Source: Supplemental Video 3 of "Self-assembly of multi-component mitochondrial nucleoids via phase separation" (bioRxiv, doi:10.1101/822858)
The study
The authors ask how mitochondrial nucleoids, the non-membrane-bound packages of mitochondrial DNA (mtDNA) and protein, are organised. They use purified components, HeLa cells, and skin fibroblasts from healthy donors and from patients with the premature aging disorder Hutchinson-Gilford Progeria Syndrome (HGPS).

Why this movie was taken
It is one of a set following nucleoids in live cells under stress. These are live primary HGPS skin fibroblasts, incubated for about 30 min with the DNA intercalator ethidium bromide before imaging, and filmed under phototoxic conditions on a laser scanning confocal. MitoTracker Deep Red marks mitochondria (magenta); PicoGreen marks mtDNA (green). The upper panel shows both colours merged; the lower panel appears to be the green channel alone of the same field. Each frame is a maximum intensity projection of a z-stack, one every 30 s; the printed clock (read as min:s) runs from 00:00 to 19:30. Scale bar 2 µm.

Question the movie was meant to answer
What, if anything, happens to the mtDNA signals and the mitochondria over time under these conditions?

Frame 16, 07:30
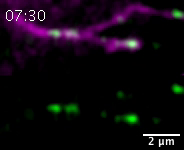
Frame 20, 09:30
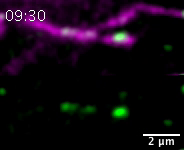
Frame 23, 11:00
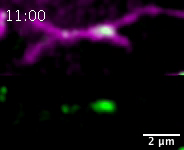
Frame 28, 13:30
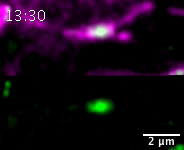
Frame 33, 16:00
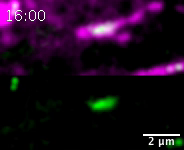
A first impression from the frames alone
A large nucleoid body moves about 0.9 µm back through the neck within one interval, leaving a thin tip without visible mtDNA. Frames: the body stays in the lower branch from 08:00 to 10:30. By 11:00 it sits at the fork, and a thin MitoTracker-labelled tip remains beyond it. Before this, the neck was narrower and fainter than the body. Known: nucleoids usually diffuse in a confined way. Inference: a wide mtDNA body crossing a narrower neck in 30 s or less suggests pulling, matrix flow driven by a pressure or tension difference, or the neck widening as the branch zips into the fork. A thin tip drawn outward at the same time, hinted at by the faint point beyond the body at 10:00, would make the two movements opposite. Collision by diffusion alone does not readily explain this key step.

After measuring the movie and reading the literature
A big mitochondrial DNA clump suddenly leaves a tip
In one stressed patient cell, a large clump of mitochondrial DNA moved about 1 µm from the end of a mitochondrial side branch to the branch point within 30 seconds, as the gap between branch and main tubule filled in, leaving a branch tip with no visible DNA.

What is missing comes first. This is one event in one cell, sampled every 30 s as a maximum projection with a matrix dye. Its cause cannot be tested here, and 0 of 4 other live movies opened repeat its full sequence.

The source paper describes enlarged mtDNA bodies as droplets that coalesce with close neighbours. Here one such body first had to travel. From 09:30 to 10:30 it sat in a short terminal branch; by 11:00 it was at the fork, 1.0 µm away. This is the only one of 50 linked large-body steps in the movie above 0.7 µm (median 0.15 µm). Neighbouring mitochondria shifted by at most 0.4 px and the branch tip by 2 px, so neither drift nor simple withdrawal explains it. The tip left behind has no detectable green. The observation is confirmed.

The interpretation is partly supported. The neck was dimmer than the body but not resolvably narrower (0.36-0.60 against 0.41-0.48 µm). The order is more informative: the neck's lowest matrix signal was 62-85 from 08:00 to 10:00, about 135 at 10:30, and the neck was gone at 11:00, while the fork's inner angle advanced 0.76 µm toward the tip. Neck opening or zipping is the best of the reader's options (about 50%). Against it, the two branches converge, so overlap could mimic filling, and the fork gained more red signal than the branch lost. Diffusion is unlikely while the body is confined, but a freed body could move 1.2-2.1 µm in 30 s at assumed viscosities of 30-10 mPa·s. The opposite pull on the tip is not supported: the tip did not advance, although a faint thread lay beyond it.

On arrival the body brightened while upstream green fell, consistent with coalescence; saturation and a later rise in total green limit this.

Two of the four other movies show looser relatives, neither with a fork opening: a tip body in WT+EtBr whose mitochondrial end also retracts, and an ambiguous shift in a swollen HGPS mitochondrion without EtBr. Links above 0.7 µm there number 10 of 520, so long steps are uncommon, not unique.

I found no description of this step in the source text passages, Figs 1 and 4 or supplement text read. Nucleoid motion uncoupled from tubule tips (PMC7478960) and displacement by tubule shape change (review PMC13627768) are known. What remains new is the setting: a large stress-induced body, a fork and a bare tip. Deciding test: 1 s imaging with matrix, inner- and outer-membrane markers over many forks.

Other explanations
1) Diffusion or passive coalescence without any need for neck opening, about 25%. For: a freed 0.3-µm-radius body in a 10-30 mPa·s matrix would move 2.1-1.2 µm rms in 30 s (assumed viscosities); neck not resolvably narrow. Against: the confined jitter before and after gives P(>1 µm) about 1e-13 (assumes Gaussian steps).
2) Motor- or tether-driven pull on the body, about 10%. For: directed nucleoid motion unsynchronised with the tubule tip is published (PMC7478960). Against: nothing seen pulling toward the fork; untested, no marker.
3) Branch membrane slides back with the body and a new tip is drawn out in the same interval, about 7%. For: in S4 frames 1-2 a tip body is carried 1.28 µm with its retracting mitochondrial end (x=62 to 84). Against: here the tip stays within 2 px.
4) Outward tip pull expelling the body, about 4%. For: faint thread in frames 19-22. Against: no tip advance during the jump.
5) Artefact (drift, splice, identity swap), about 4%. Against: shift <=0.4 px, no duplicated or abrupt frame; fork nucleoid only 2.2k against 23.5k for the body.

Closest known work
Nearest opened: PMC7478960 (passages): nucleoids transported in KIF5B-driven tubules, some faster than the tubule tip, and directed motion in the network. Same: nucleoid motion uncoupled from the tip. Differs: Cos-7 tubulation moving nucleoids into thin tubules. Left as new: one large stress-induced body leaving a tip for a branch point as the fork fills in.
PMC13627768 (review, opened, passages): reports Landoni et al. 2026, pearling displaces nucleoids toward pearl centres and they may stay there. Same: tubule shape change moves nucleoids to wide regions. Differs: periodic pearling, no fork. Primary paper not found in searches.
PMC5595809 (opened, passages): nucleoids move actively, attach and detach independently of fission/fusion. Differs: unstressed, small, reversible.
PMC10998583 (abstract only): tension draws thin tails and gives fragments with or without mtDNA. Differs: pulled tail and fission.
PMC7993880, PMC10638388 (abstracts only): clustered nucleoids in enlarged mitochondria; no transit in the abstracts.

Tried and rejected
Mutual-nearest-neighbour tracking missed the known jump, so its 'no large steps' result was discarded; mass-weighted assignment finds it, though some of its long links elsewhere are ambiguous. Drift ruled out locally. Squeezing through a narrower neck not supported: FWHM not resolvably below the body. Outward tip pull during the jump rejected on tip position, though the thread is in the pixels. Mass conservation not claimed: saturation, a rise in total green in frame 24 and a dim frame 26. Red redistribution is only qualitative: fork gain exceeds branch loss. Not run: a control separating neck filling from overlap of the main tubule. Published peer-reviewed version not found by search.

